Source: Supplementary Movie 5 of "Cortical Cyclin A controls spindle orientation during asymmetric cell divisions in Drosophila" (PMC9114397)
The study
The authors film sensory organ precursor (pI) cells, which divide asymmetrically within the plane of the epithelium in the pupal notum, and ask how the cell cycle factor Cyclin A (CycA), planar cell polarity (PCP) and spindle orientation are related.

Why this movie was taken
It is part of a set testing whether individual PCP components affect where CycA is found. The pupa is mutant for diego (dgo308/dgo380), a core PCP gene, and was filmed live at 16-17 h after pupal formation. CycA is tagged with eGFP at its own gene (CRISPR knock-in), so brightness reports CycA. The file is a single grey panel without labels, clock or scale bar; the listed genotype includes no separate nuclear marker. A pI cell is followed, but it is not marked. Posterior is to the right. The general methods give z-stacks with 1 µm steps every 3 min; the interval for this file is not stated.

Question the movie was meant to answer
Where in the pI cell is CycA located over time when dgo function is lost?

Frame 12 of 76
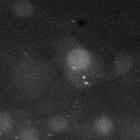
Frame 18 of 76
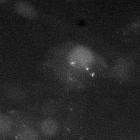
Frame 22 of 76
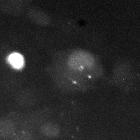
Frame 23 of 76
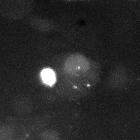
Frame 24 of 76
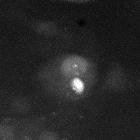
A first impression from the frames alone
The CycA foci mark the future crescent side many frames ahead and appear to be absorbed into it. Seen: small foci repeatedly occupy the same lateral side of the nucleus from about frame 12. The line first appears next to them (frames 26-29), and as it thickens (31-38) separate foci become fewer until one band remains. Inference: they could be CycA-carrying vesicles delivering material, condensates nucleating the cap, or simply structures under the apical surface where the cap later forms. The notes treat foci and crescent mostly as separate things, but their order and shared place suggest a link.

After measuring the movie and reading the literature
CycA dots before the crescent: already published
In the one mutant fly bristle precursor cell followed here, bright Cyclin A dots lie mostly on the side where a Cyclin A band later forms, an order the paper already describes for normal cells; that the dots are absorbed into the band is not shown.

Absorption of the CycA foci into the crescent is not shown. It needs depth, a centrosome marker and photoconversion, and none can be done on this file.

What is seen: one diego-mutant precursor cell carries a few bright CycA foci, then a thin line, then a band that ends as a cortical crescent at frame 41. Foci away from the nuclear rim favour the later band side: 77% below the nucleus in frames 1-11 (n=22 detections), 96% in frames 12-25 (n=28), all in one cell. The bias therefore precedes frame 12 and turns from below-right to below.

What went against the first reading: one focus moves round the nuclear rim and sits on the opposite side at frames 25-31. Separate foci reappear at frames 35 and 38 after single-piece frames, and the drop in number depends on threshold. Focal signal rises about 1.7-fold between frames 12-22 and 25-32 at four thresholds, so the band is more than the earlier visible dots pushed together. Later it is flat at low thresholds and falls at high ones, which neither proves nor excludes coalescence.

Other movies: in the control of Movie 1 a cluster of dots lies along the arc that becomes the crescent, while a round focus outlives it. In dgo Movie 6, 3 of 7 cells agree (one weakly), 1 disagrees because two foci stay left while the line forms elsewhere, and 3 are unclear; this was by eye and unblinded. In dsh1 two foci separate and flank the chromosomes, as centrosomes would, with no crescent. Epithelial neighbours also carry foci. Foci alone do not predict a crescent.

The source paper has the main point for control cells: puncta first, then the crescent, with centrosomes marked apart and a Dot phase drawn before a Crescent phase. For dgo it reports the crescent in 93% of cells and not strictly posterior, with gamma-tubulin spots and crescent side by side, but I found no statement on dots there.

Best explanation, inferred: early apical cortical CycA plus the apical centrosome on one side, the basal centrosome at the nuclear rim, about 75%. Overlap of unrelated foci remains possible, vesicle delivery has no direct support, and autofluorescence lacks an untagged control. What is left as new is the same order in a dgo cell, a small extension. I score it low.

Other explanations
R1. CycA vesicles deliver material to the crescent, about 5%. For: mobile dots near the band, flux rises as the line appears. Against: no vesicle marker, 0 fusions tracked, foci in Movie 6 c1 stay apart from the line.
R2. All foci are centrosomes or general puncta that only overlap the band, about 15%. For: foci without a crescent in dsh1 and in epithelial neighbours; neighbour foci also lie off-centre (222 detections, 70% to the right of the nearest nuclear blob, crude). Against: three or more dots at once in f18-22 plus the rim focus; arc-shaped dot cluster in Movie 1.
R3. Autofluorescent granules or debris, about 5%. For: large saturated bodies cross the field, no untagged control. Against: foci stay with the cell for about 40 frames; antibody-stained CycA spots exist at gamma-tubulin.
R4. Geometry: the nucleus is off-centre, so any apical structure projects to one side. Not exclusive and not excluded without z.

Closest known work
Nearest: PMC9114397 (opened). Same: protein, cell, order and place. Differs: described for control, not dgo; absorption not measured. Left as new: the order in one dgo cell of Movie 5, partly matched in Movie 6. PMC7812317 (opened by keyword): cytoplasmic Cyclin A2 in human G2 cells; no crescent in the passages read. Not opened, abstracts only: PMC3094756 (polarity proteins in stable membrane puncta), PMC12084343 and PMC5493435 (Meru, SOP polarity).

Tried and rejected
Start at frame 12: rejected, bias from frame 1. All foci on one side: rejected, rim focus. Band as mere redistribution of earlier visible foci: not supported, flux rises about 1.7x at four thresholds. Falling component count as proof of absorption: rejected, re-separation at f35 and f38 and threshold dependence. Flat flux while merging as evidence for coalescence: weakened, holds only at low thresholds. Foci as a reliable predictor of crescent side: not supported, Movie 6 3 agree, 1 against, 3 unclear; dsh1 has foci and no crescent. Not runnable here: z separation, centrosome co-label, untagged control, photoconversion.

